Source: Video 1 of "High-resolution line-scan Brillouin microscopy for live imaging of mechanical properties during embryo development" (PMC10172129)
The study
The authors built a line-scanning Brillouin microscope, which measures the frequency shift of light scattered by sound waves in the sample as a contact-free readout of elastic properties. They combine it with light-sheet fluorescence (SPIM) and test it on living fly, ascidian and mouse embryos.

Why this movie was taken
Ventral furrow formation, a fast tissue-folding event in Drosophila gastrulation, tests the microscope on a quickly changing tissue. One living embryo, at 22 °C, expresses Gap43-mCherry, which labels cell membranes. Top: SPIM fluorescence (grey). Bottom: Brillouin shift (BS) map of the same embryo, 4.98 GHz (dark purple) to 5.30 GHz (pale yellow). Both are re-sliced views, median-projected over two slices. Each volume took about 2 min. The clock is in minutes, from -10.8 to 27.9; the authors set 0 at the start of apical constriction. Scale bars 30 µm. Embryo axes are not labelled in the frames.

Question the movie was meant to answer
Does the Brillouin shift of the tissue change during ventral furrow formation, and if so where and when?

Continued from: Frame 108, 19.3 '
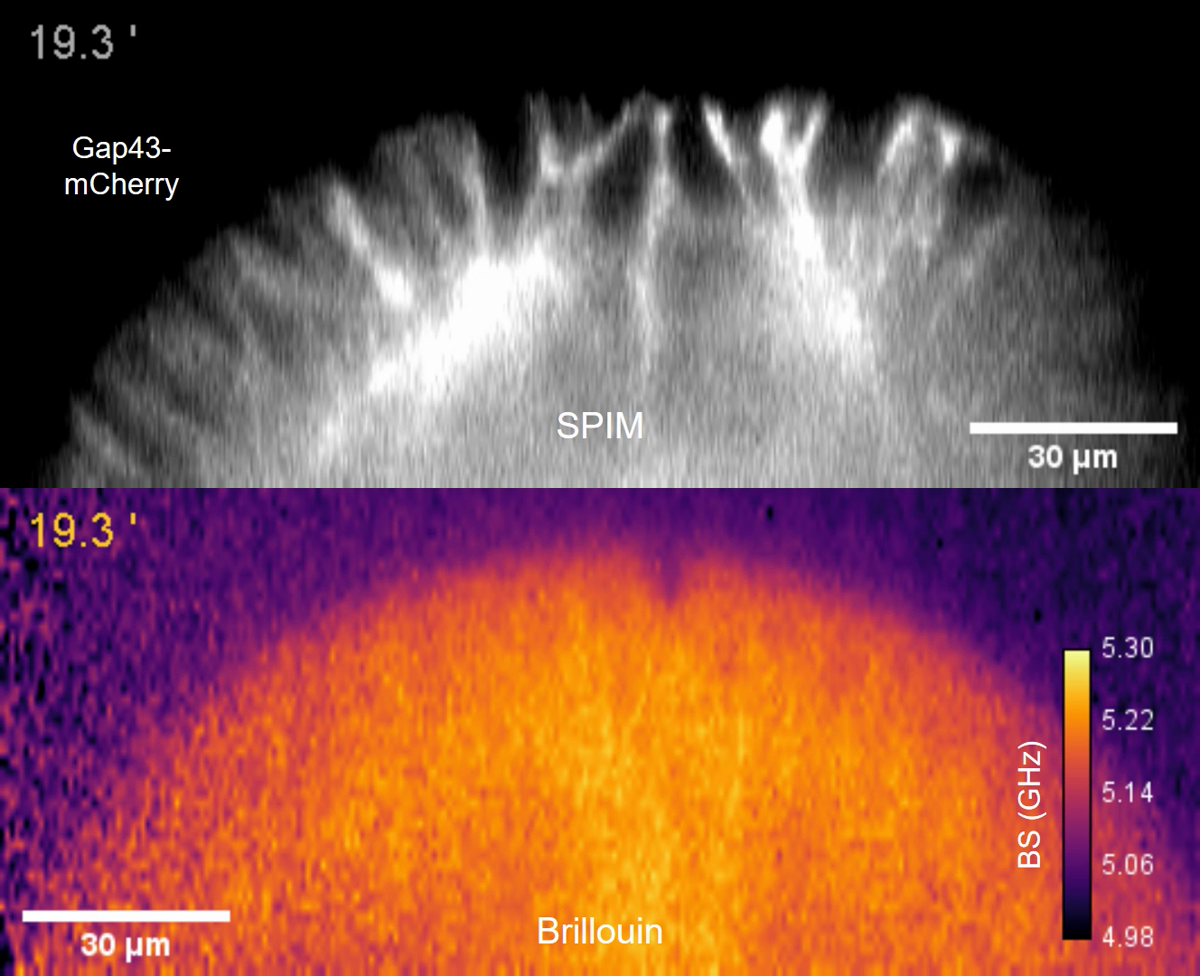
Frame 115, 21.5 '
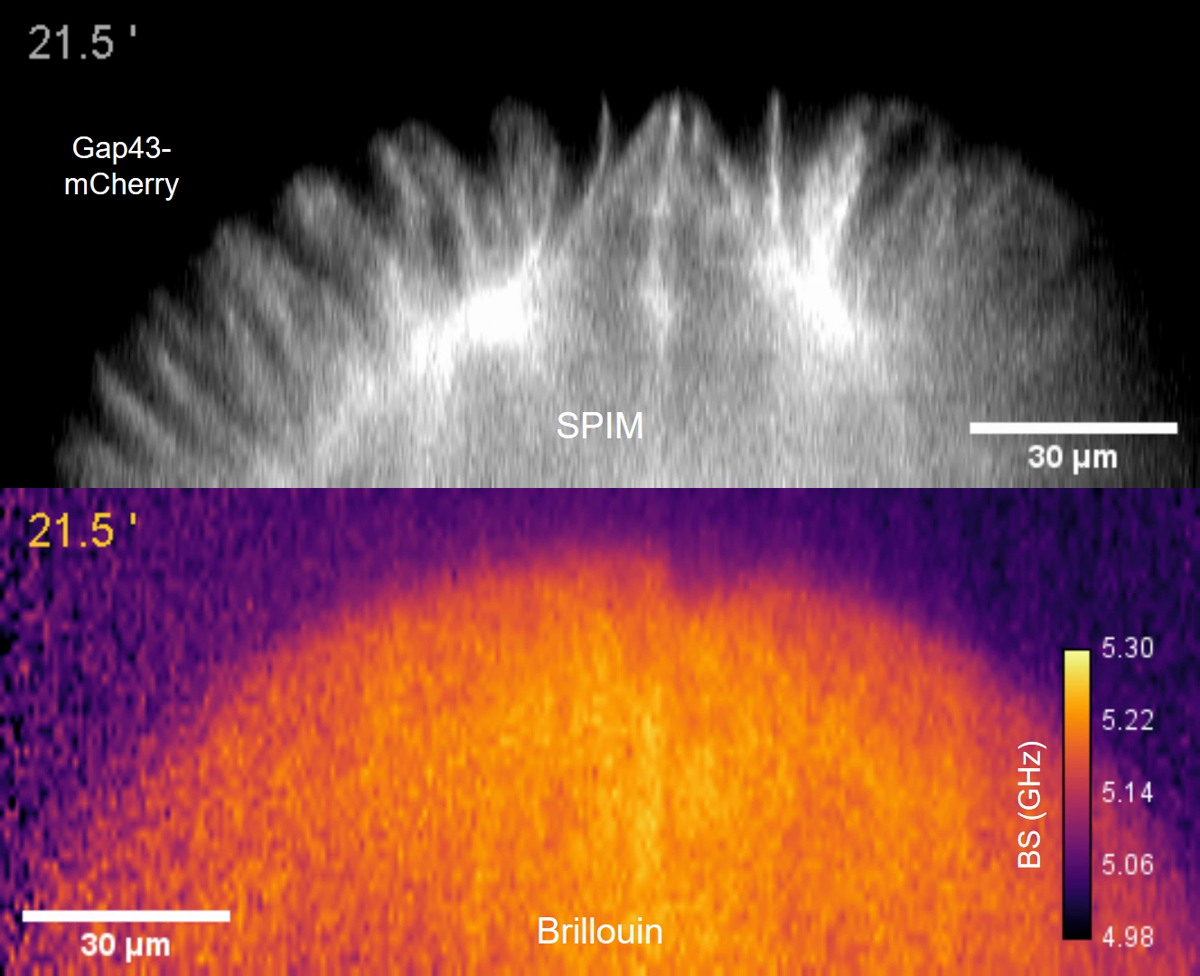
The ectoderm's advance over the mesoderm is slowing, and the flanking tissue is changing shape instead. The left basal Gap43-mCherry band, which gained about 8 µm per interval earlier, no longer moves toward the midline. It condenses into a compact patch, and a similar patch on the right now lies about 15 µm from the seam. The apical surfaces already meet at the midline while the basal patches remain about 33 µm apart, so the cells between them, not an open gap, now separate the two sides.

The midline cells form a tent-like group with narrow apices, flanked by broad, dark apical regions. The seam is fainter, with a bright node about 30 µm deep, perhaps remaining mesodermal membrane. Left-flank apices bulge as rounded domes between clefts. This may reflect relaxed apical tension or early mitotic rounding, but neither is marked.

The Brillouin shift at the midline has returned to within a few MHz of its values before constriction at every depth. A thin streak near 5.24–5.25 GHz remains, no stronger than streaks already present then, and it lies beside a new one-sided surface step absent from the membrane image. The centre still stands out mainly because tissue deeper than 30 µm below the flanks stays 10–25 MHz lower than it began.

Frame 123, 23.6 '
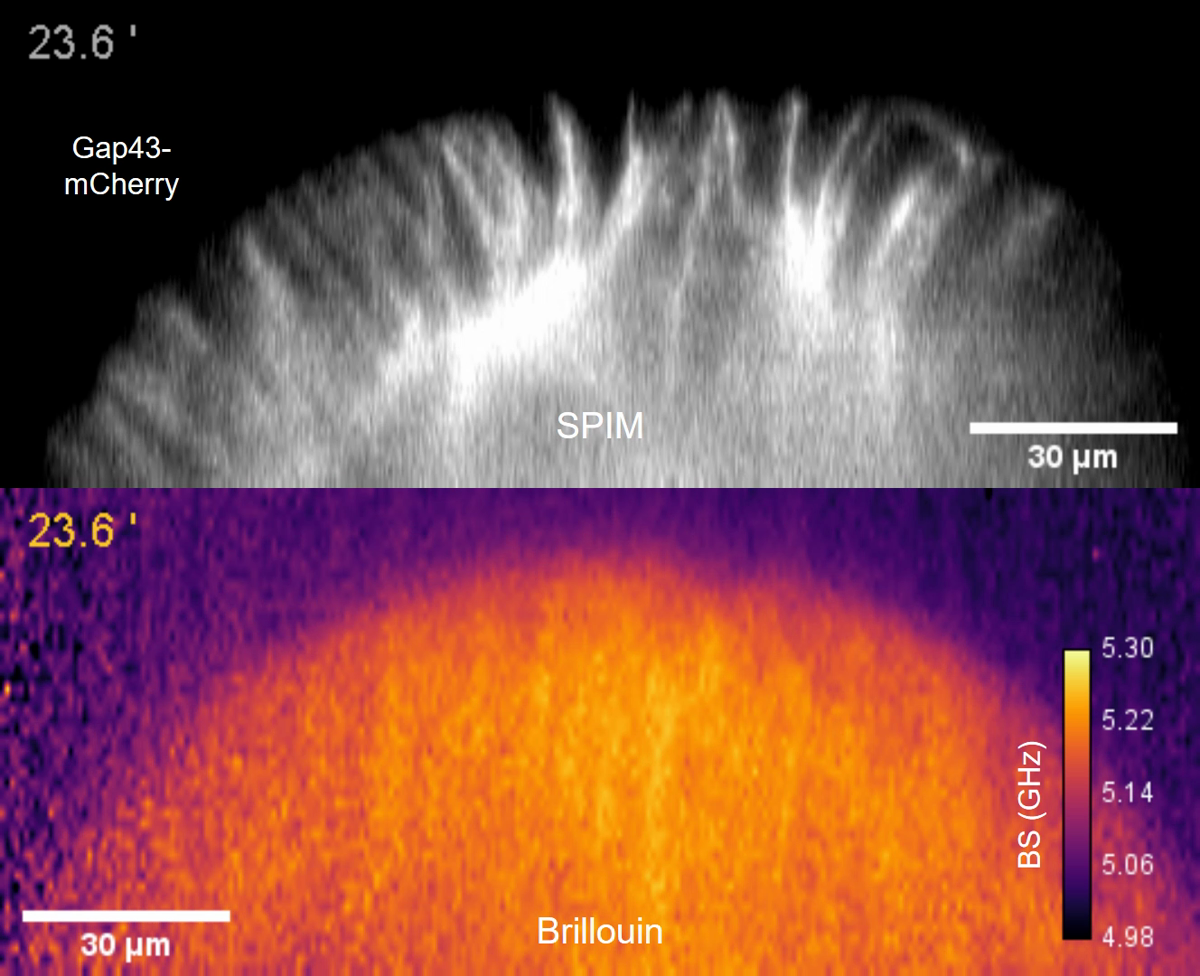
The ectoderm is still settling over the internalised mesoderm, and the midline surface is healing into a continuous epithelium. The gap between the two basal Gap43-mCherry patches has narrowed from about 33 to 28 µm, so their convergence has resumed. Most of the left band's roughly 8 µm advance is shared by the midline seam, whose top shifted about 7 µm the same way, so this is partly bulk tissue motion.

The tent of narrow midline apices has opened into broader surfaces, probably as apical tension eases, and the deep membrane node has gone. The left-flank domes have flattened within 2 min, which argues against mitotic rounding there. Germband extension, known from other work to start around now, could also be carrying different cells through this section.

The Brillouin surface step has shrunk from about 4 to 2 µm. A faint midline streak near 5.24 GHz persists, but the centre as a whole is at or slightly below its values before constriction below 25 µm. The streak therefore shows no lasting rise; it stands out against deep tissue on both sides that remains 10–20 MHz lower.

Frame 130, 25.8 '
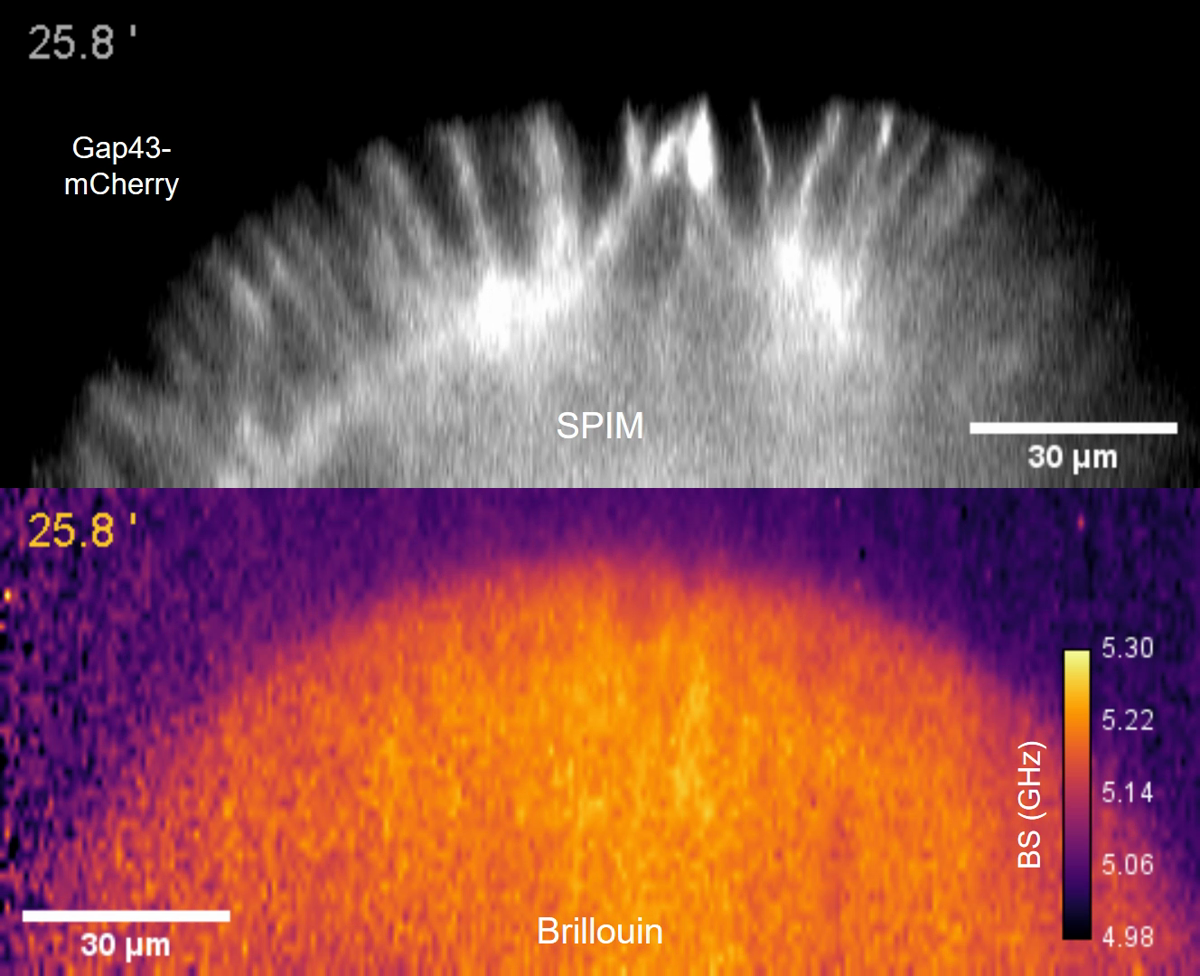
The ectoderm is settling into a continuous sheet over the internalised mesoderm, while the cells at the midline regroup. On the left flank, the basal Gap43-mCherry glow now forms a nearly unbroken line about 26 µm beneath the apices, compared with about 30 µm in the same region just before constriction. This may reflect slight ectodermal cell shortening, but the difference is near what a tilted section could give. The inner edges of the bright basal patches remain about 29 µm apart, so convergence has made little clear progress in this interval.

At the midline, the long seam has given way to a bright wedge about 13 µm deep, from which membranes diverge toward both patches like a tent. Mesectoderm cells may be crowding where the two sides meet, above mesoderm. Their apices are narrow again after broadening at 23.6 min, though germband extension could have brought different cells into the section.

The Brillouin step is now a small notch. A short streak near 5.24–5.25 GHz lies roughly beneath it, no higher than the brightest tissue before constriction, and the midline below 20 µm is at or slightly below its early values. Only a layer about 10 µm beneath the central apices stays some 5–10 MHz higher, close to the noise, so any remaining response is weak.

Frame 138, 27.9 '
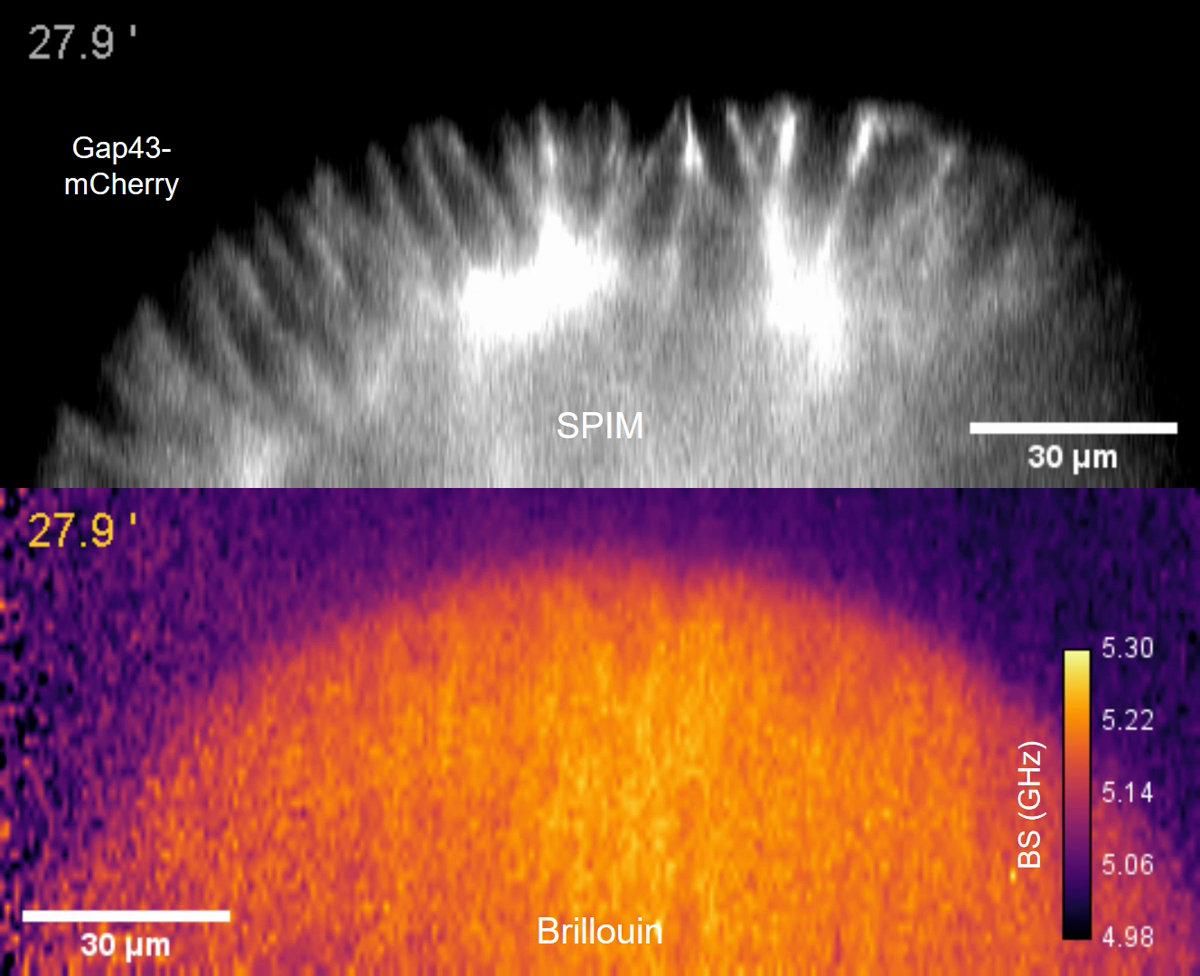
The ectodermal flanks are drawing closer again beneath the midline cells. The gap between their bright basal Gap43-mCherry patches narrows from about 29 to 22 µm, mostly as the left patch expands inward, so convergence had not ended at 25.8 min. Both patches brighten, perhaps because membranes crowd at the ectoderm–mesoderm boundary, though different cells may be entering the section. The dense midline wedge shrinks to a narrow apical node between broader cells, suggesting that crowding there was short-lived. Left-flank apices bulge between clefts, and the continuous basal line seen at 25.8 min has broken up, weakening the case for a settled, uniform sheet.

The midline streak spreads into a diffuse central zone near 5.22–5.24 GHz, within about 8 MHz of its values before constriction. It still stands above the flanks because their deep tissue has dropped by 15–25 MHz, not because the centre stays raised. Overall, the Brillouin shift rises in the central furrowing tissue soon after constriction begins, moves inward, peaks near 5.27–5.29 GHz around internalisation, then returns to its starting level within the sampled depth. This supports a transient mechanical change, but density, refractive index and optical distortion remain unseparated from modulus.

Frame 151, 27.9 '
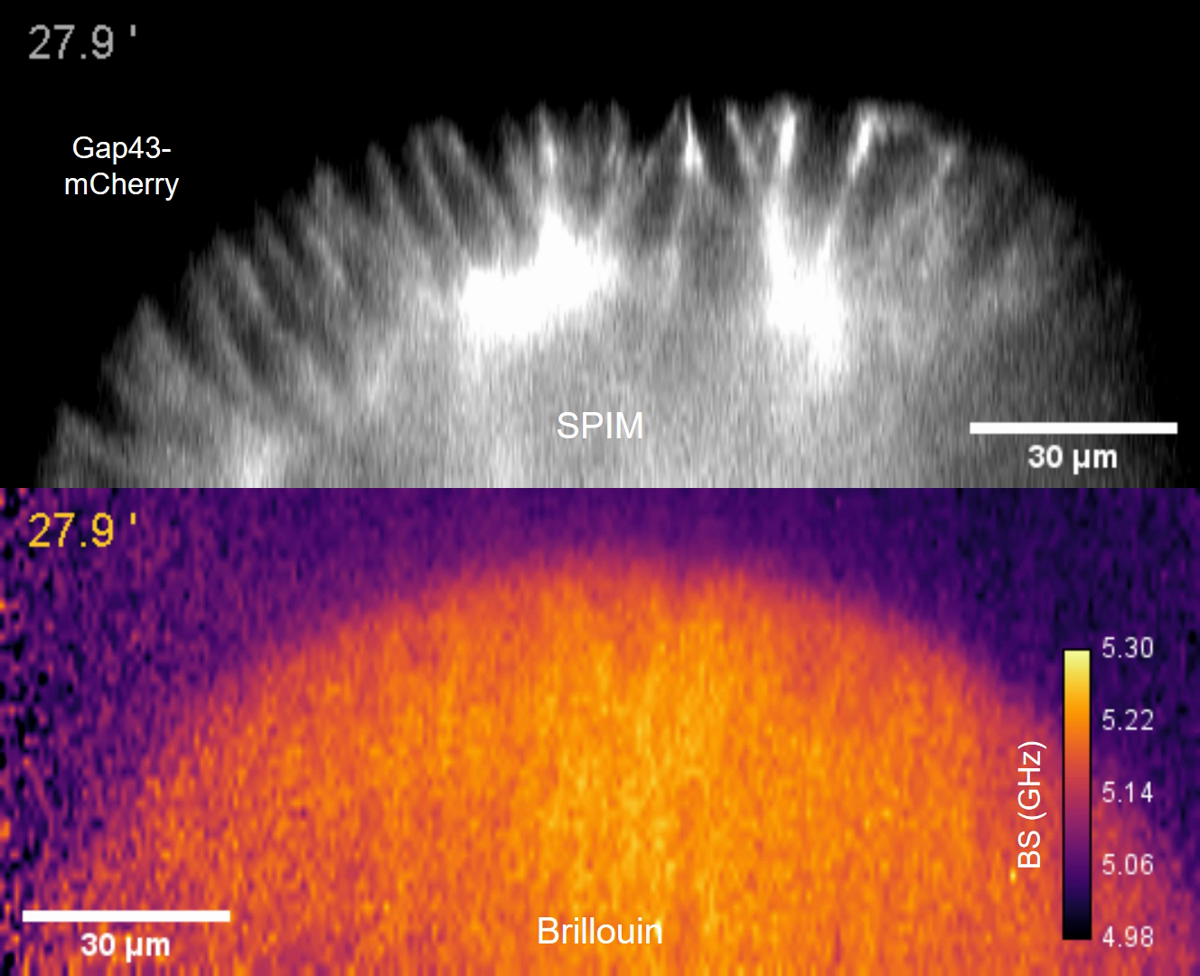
The embryo shows no new biological change here: the clock still reads 27.9 min, and the Gap43-mCherry membranes and the Brillouin map repeat the same time point, so no developmental time has passed. The unchanged scene therefore cannot tell us whether the ectoderm has stopped converging or the tissue has reached a mechanical steady state.

The recording ends with the mesoderm out of clear view, the ectodermal flanks about 22 µm apart at their bright basal patches, and the central zone near 5.22–5.24 GHz. The shift at the midline is back within about 8 MHz of where it began. The centre remains slightly above its surroundings because deep tissue below the flanks is lower than at the start. Whether the mesoderm itself has softened again, or has moved beyond the sampled depth, would need later time points, deeper imaging, and separate measurements of refractive index and density.

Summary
Ventral furrow formation turns local apical contraction into folding of a whole epithelium. From other work, Twist and Snail activate apical actomyosin through Fog and Rho1, and adherens junctions transmit the tension; none of these is labelled here.

From -10.8 to -2.2 min, Gap43-mCherry membranes deepened from about 27 to 36 µm as cellularization finished. Around 0–2.1 min, crown cells narrowed apically and dark ovals, probably nuclei, moved basally, without changing the tissue outline. By 4.3 min central apices crowded together, neighbours leaned toward them, probably pulled through junctions, and the crown flattened. The sheet bent at 6.4–8.6 min, and the membrane groove reached about 9 µm at 10.8 min. By 12.9 min it had closed into a midline seam, with the mesoderm probably inside; cell shortening was not resolved.

Afterwards, flanking ectoderm converged unevenly over the site, and midline cells regrouped until 27.9 min. The Brillouin shift rose in the central cells during folding, moved inward with invagination, and returned to its starting level.

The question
Largely answered for where and when; not for why. Before constriction the shift climbed smoothly from about 5.15 GHz under the apices to 5.24 some 35–40 µm deep. The centre first rose at 2.1 min, by 8–12 MHz between about 5 and 20 µm below the surface, and gained 15–25 MHz in the upper 25 µm by 8.6 min. It peaked near 5.27–5.29 GHz at 12.9 min, by then over 30 MHz above baseline at 35–50 µm depth. From 15.0 min it receded from the surface inward, and by 19.3–21.5 min the midline was within about 10 MHz of its early values. The outer flank layer changed little, but deep flank tissue fell 20–30 MHz by 12.9 min and stayed low, so late central contrast is not a lasting rise.

A matching transient rise is reported in other embryos, peaking as invagination starts (PMC12259986). Here the two panels' grooves do not match, and density, refractive index and groove optics are not separated from modulus. This is one embryo.

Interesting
1. The early rise lies beneath the constricting apices and above the deep nuclei, where cells are being stretched. From other work, microtubules align in this compartment, and depolymerising them lowered the peak from about 26 to 16 MHz (PMC12259986), so microtubules may contribute more than apical myosin. Fairly confident in the location, moderate on the cause. Test: image microtubules and nuclei alongside the shift in this same setup, inhibit Rho kinase, and map refractive index.

2. At 10.8–12.9 min two unequal high-shift bands flank a lower-shift seam. The two sides of the mesoderm may differ mechanically, or the groove may distort the light. The split is clear; a biological origin is uncertain. Test: rotate the embryo, or image a passive groove of similar shape and index.

3. Deep flank tissue loses shift as the centre gains it, and only partly recovers. Yolk and cell bases may be rearranged by the incoming mesoderm, or less light may return from depth. The fall is clear on both sides; its cause is not. Test: label yolk and basal membranes, and compare signal strength and linewidth with the shift.

4. Bright basal Gap43-mCherry patches approach the midline after internalisation, from about 33 µm apart at 21.5 min to 22 µm at 27.9 min, and brighten without a matching high-shift patch. They could mark folded membrane at the ectoderm–mesoderm boundary. Fairly sure of the convergence, unsure of identity, since germband extension may bring in new cells. Test: track cells in 3D with Snail and Single-minded reporters.

